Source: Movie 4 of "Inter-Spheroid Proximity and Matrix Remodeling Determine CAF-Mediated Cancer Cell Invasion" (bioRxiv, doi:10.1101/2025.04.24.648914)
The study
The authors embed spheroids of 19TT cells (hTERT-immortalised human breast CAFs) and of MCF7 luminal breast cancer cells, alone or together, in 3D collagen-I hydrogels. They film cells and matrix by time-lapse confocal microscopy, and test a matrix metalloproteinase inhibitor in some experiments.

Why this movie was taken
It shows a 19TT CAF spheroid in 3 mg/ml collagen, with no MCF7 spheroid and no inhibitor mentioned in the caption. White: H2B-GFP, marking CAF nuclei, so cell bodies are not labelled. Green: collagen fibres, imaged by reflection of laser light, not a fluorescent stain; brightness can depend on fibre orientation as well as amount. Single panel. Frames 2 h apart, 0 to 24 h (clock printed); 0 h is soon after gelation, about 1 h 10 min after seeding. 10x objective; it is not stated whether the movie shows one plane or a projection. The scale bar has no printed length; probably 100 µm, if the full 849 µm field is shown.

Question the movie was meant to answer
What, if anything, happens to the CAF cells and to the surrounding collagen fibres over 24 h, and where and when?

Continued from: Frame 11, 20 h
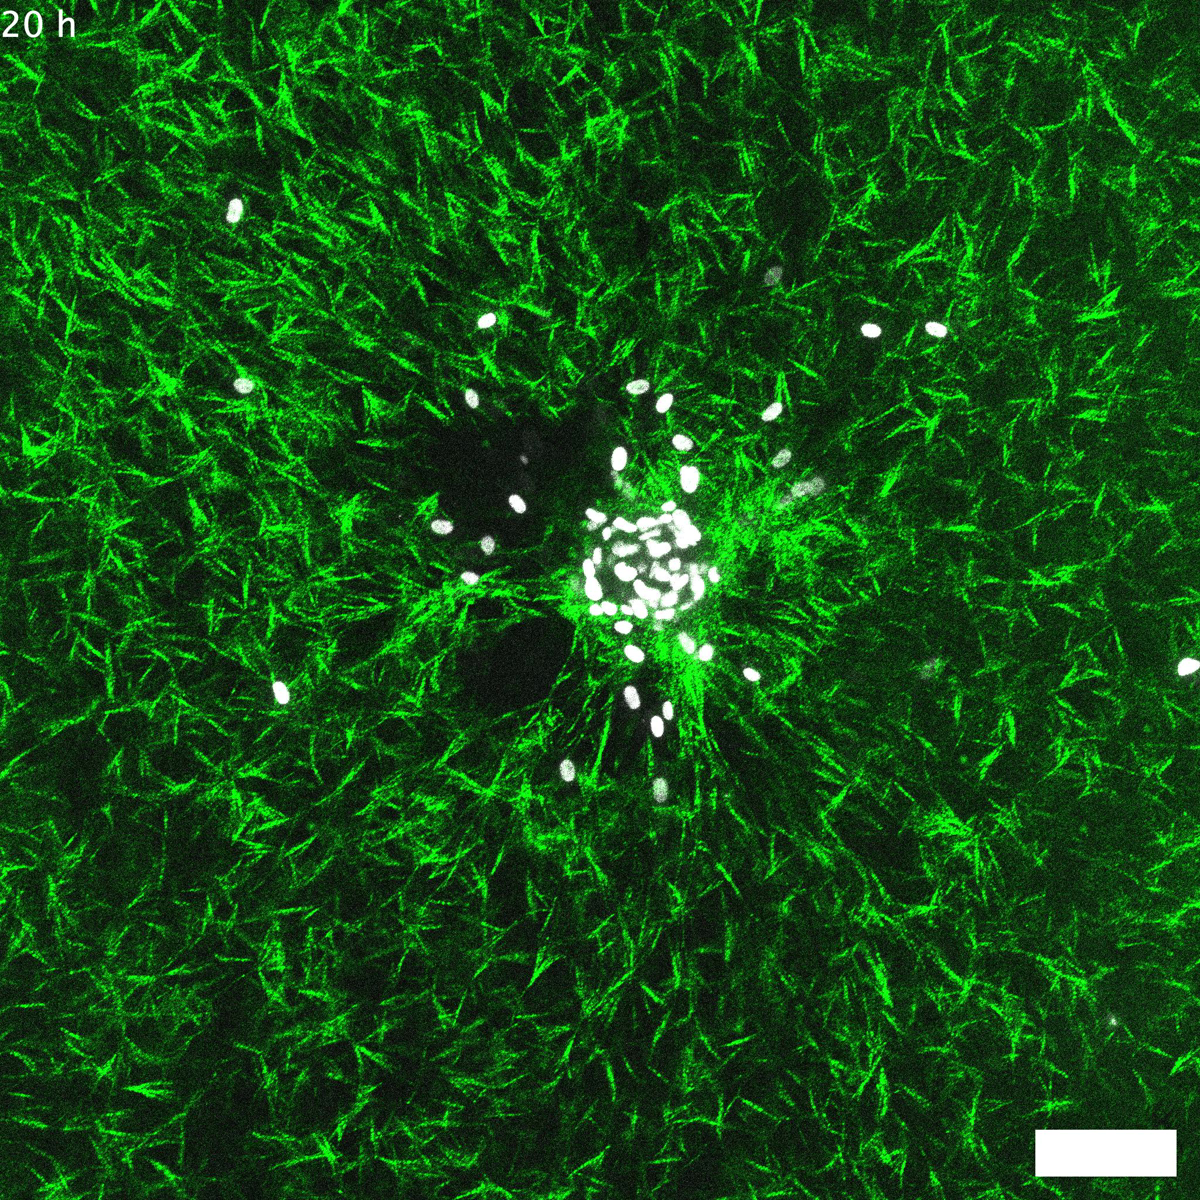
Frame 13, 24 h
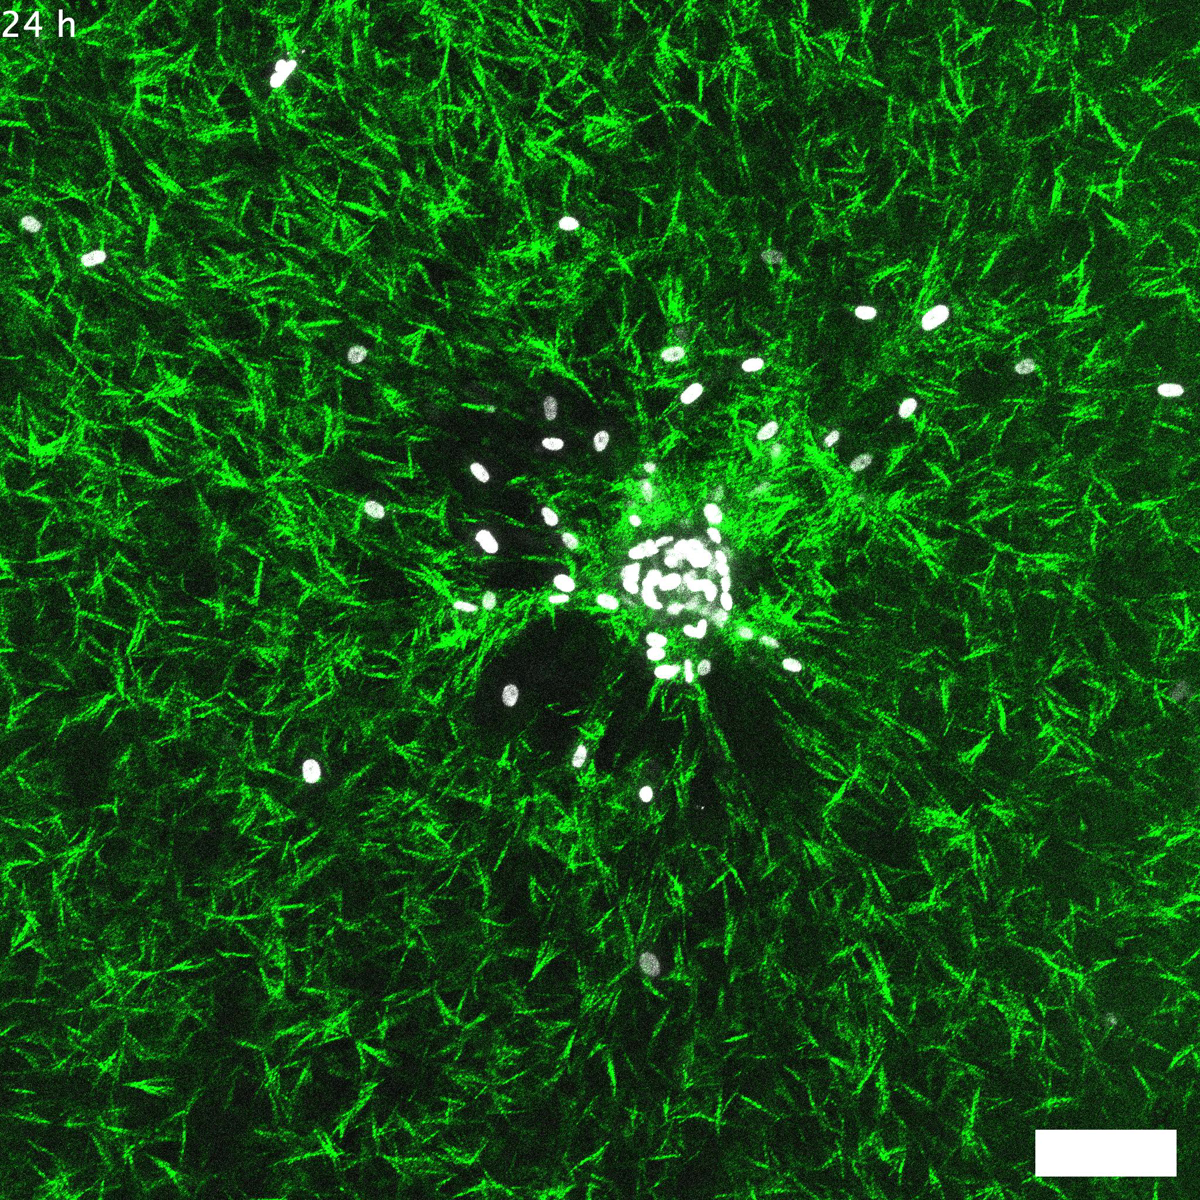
The CAFs keep leaving an increasingly depleted core, apparently using collagen they have aligned. About 45 nuclei now lie outside, up from about 30, while the core shrinks from roughly 90 to 70–75 µm, mostly before 22 h, and shifts about 25–30 µm away from the left flank. Unequal traction or uneven cell loss could move it.

Several nuclei line the tract above the lower-left void, supporting contact guidance. That void widens until 22 h and then narrows slightly; a cell appears inside it by 22 h and barely moves afterward, perhaps lacking grip. The upper-left void regains thin strands and shrinks to less than half its area at 20 h, weakening the case for simple progressive digestion there. Below, the dense rim bundle thins into separate radial strands, while collagen stays dense to the upper right.

The lower leader advances at about 30 µm/h; an upper-left one is probably faster, at about 45 µm/h, nearing 490 µm from the rim. Distant collagen remains largely disordered, although it has been drawn inward over the day, so alignment and bundling are strongest near the spheroid. Overall, pulling on all sides preceded visible exit, and gaps opened later; traction explains much, but metalloproteinase involvement remains untested here.

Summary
CAFs in this gel both pull on collagen and migrate through it. In other work, fibroblasts grip fibrils through integrins, pull with actomyosin and follow aligned bundles, while metalloproteinases cut fibrils. The movie shows only nuclei and reflecting fibres, so those mechanisms are inferred.

At 0 h the CAFs form a compact spheroid about 110 µm across (if the bar is 100 µm) in a disordered network. Through 6 h no nucleus clearly leaves, yet collagen moves toward the spheroid from all sides, most evenly at 2–4 h and out to 300–400 µm, and strands become radial at the upper left. Cells exit on several sides between 6 and 8 h. A gap opens at the upper left from 10 to 12 h as dispersal accelerates, and the collagen beyond it moves outward, as in recoil. Strong pulling resumes at 12–14 h. Fibres gather at the rim and become radial, and a second gap appears by 20 h. By 24 h about 45 nuclei lie outside, some leaders having moved at 30–45 µm/h. The core has shrunk to 70–75 µm and sits about 60–65 µm from its starting place, away from the left flank; about half of that shift came before any cell left.

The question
The movie largely answers the question. CAFs disperse without cancer cells: none is outside at 0 h, six or seven are at or beyond the rim at 8 h, 17 or 18 are outside at 12 h and about 45 at 24 h. They also remodel collagen in order: inward displacement on all sides before exit, radial bundling strongest on one flank at 6–8 h, a gap at 10–12 h, then dense rim bundles, radial strands and a second gap by 20 h. The companion MCF7 film, where the gel moves by less than about 1 µm per 2 h after the first interval, argues that CAF traction rather than settling draws the matrix in. Unlabelled protrusions could precede visible exit. The movie cannot say whether the gaps come from tearing, slipping or proteolysis, or exclude fibres turning out of view. It is one spheroid, without a cell-free gel or inhibitor.

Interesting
1. The collagen gaps are local and partly reversible: the upper-left one opens as the collagen beyond it moves outward, and regains thin strands by 24 h. This suggests release of tension more than steady digestion alone, with moderate confidence. Metalloproteinases may still contribute: in single companion films a vehicle-treated CAF spheroid opens a very large void by 24 h, while with batimastat many cells leave but no comparable void grows. Those gels look different and the batimastat gel was dim near the cells from the start. Fluorescent collagen in z-stacks, a cleaved-collagen antibody, and separate myosin and metalloproteinase inhibition would test it.

2. The lone distant nucleus drifts about 20 µm toward the spheroid by 24 h while fading and shrinking. It moves mainly when the collagen around it moves, and pauses when that collagen pauses, so it is probably a dying cell carried by long-range matrix pull. Confidence is moderate for passive transport, low for death. Embedded beads, a cell-free gel and a viability dye would test these.

3. CAFs often travel in file, and one follower reaches its leader's earlier position. Leaders may leave aligned or opened paths that ease later migration. Confidence in the files is fairly high, but low in the cause. Membrane labels, faster 3D tracking and laser cutting of the collagen behind leaders would test it.

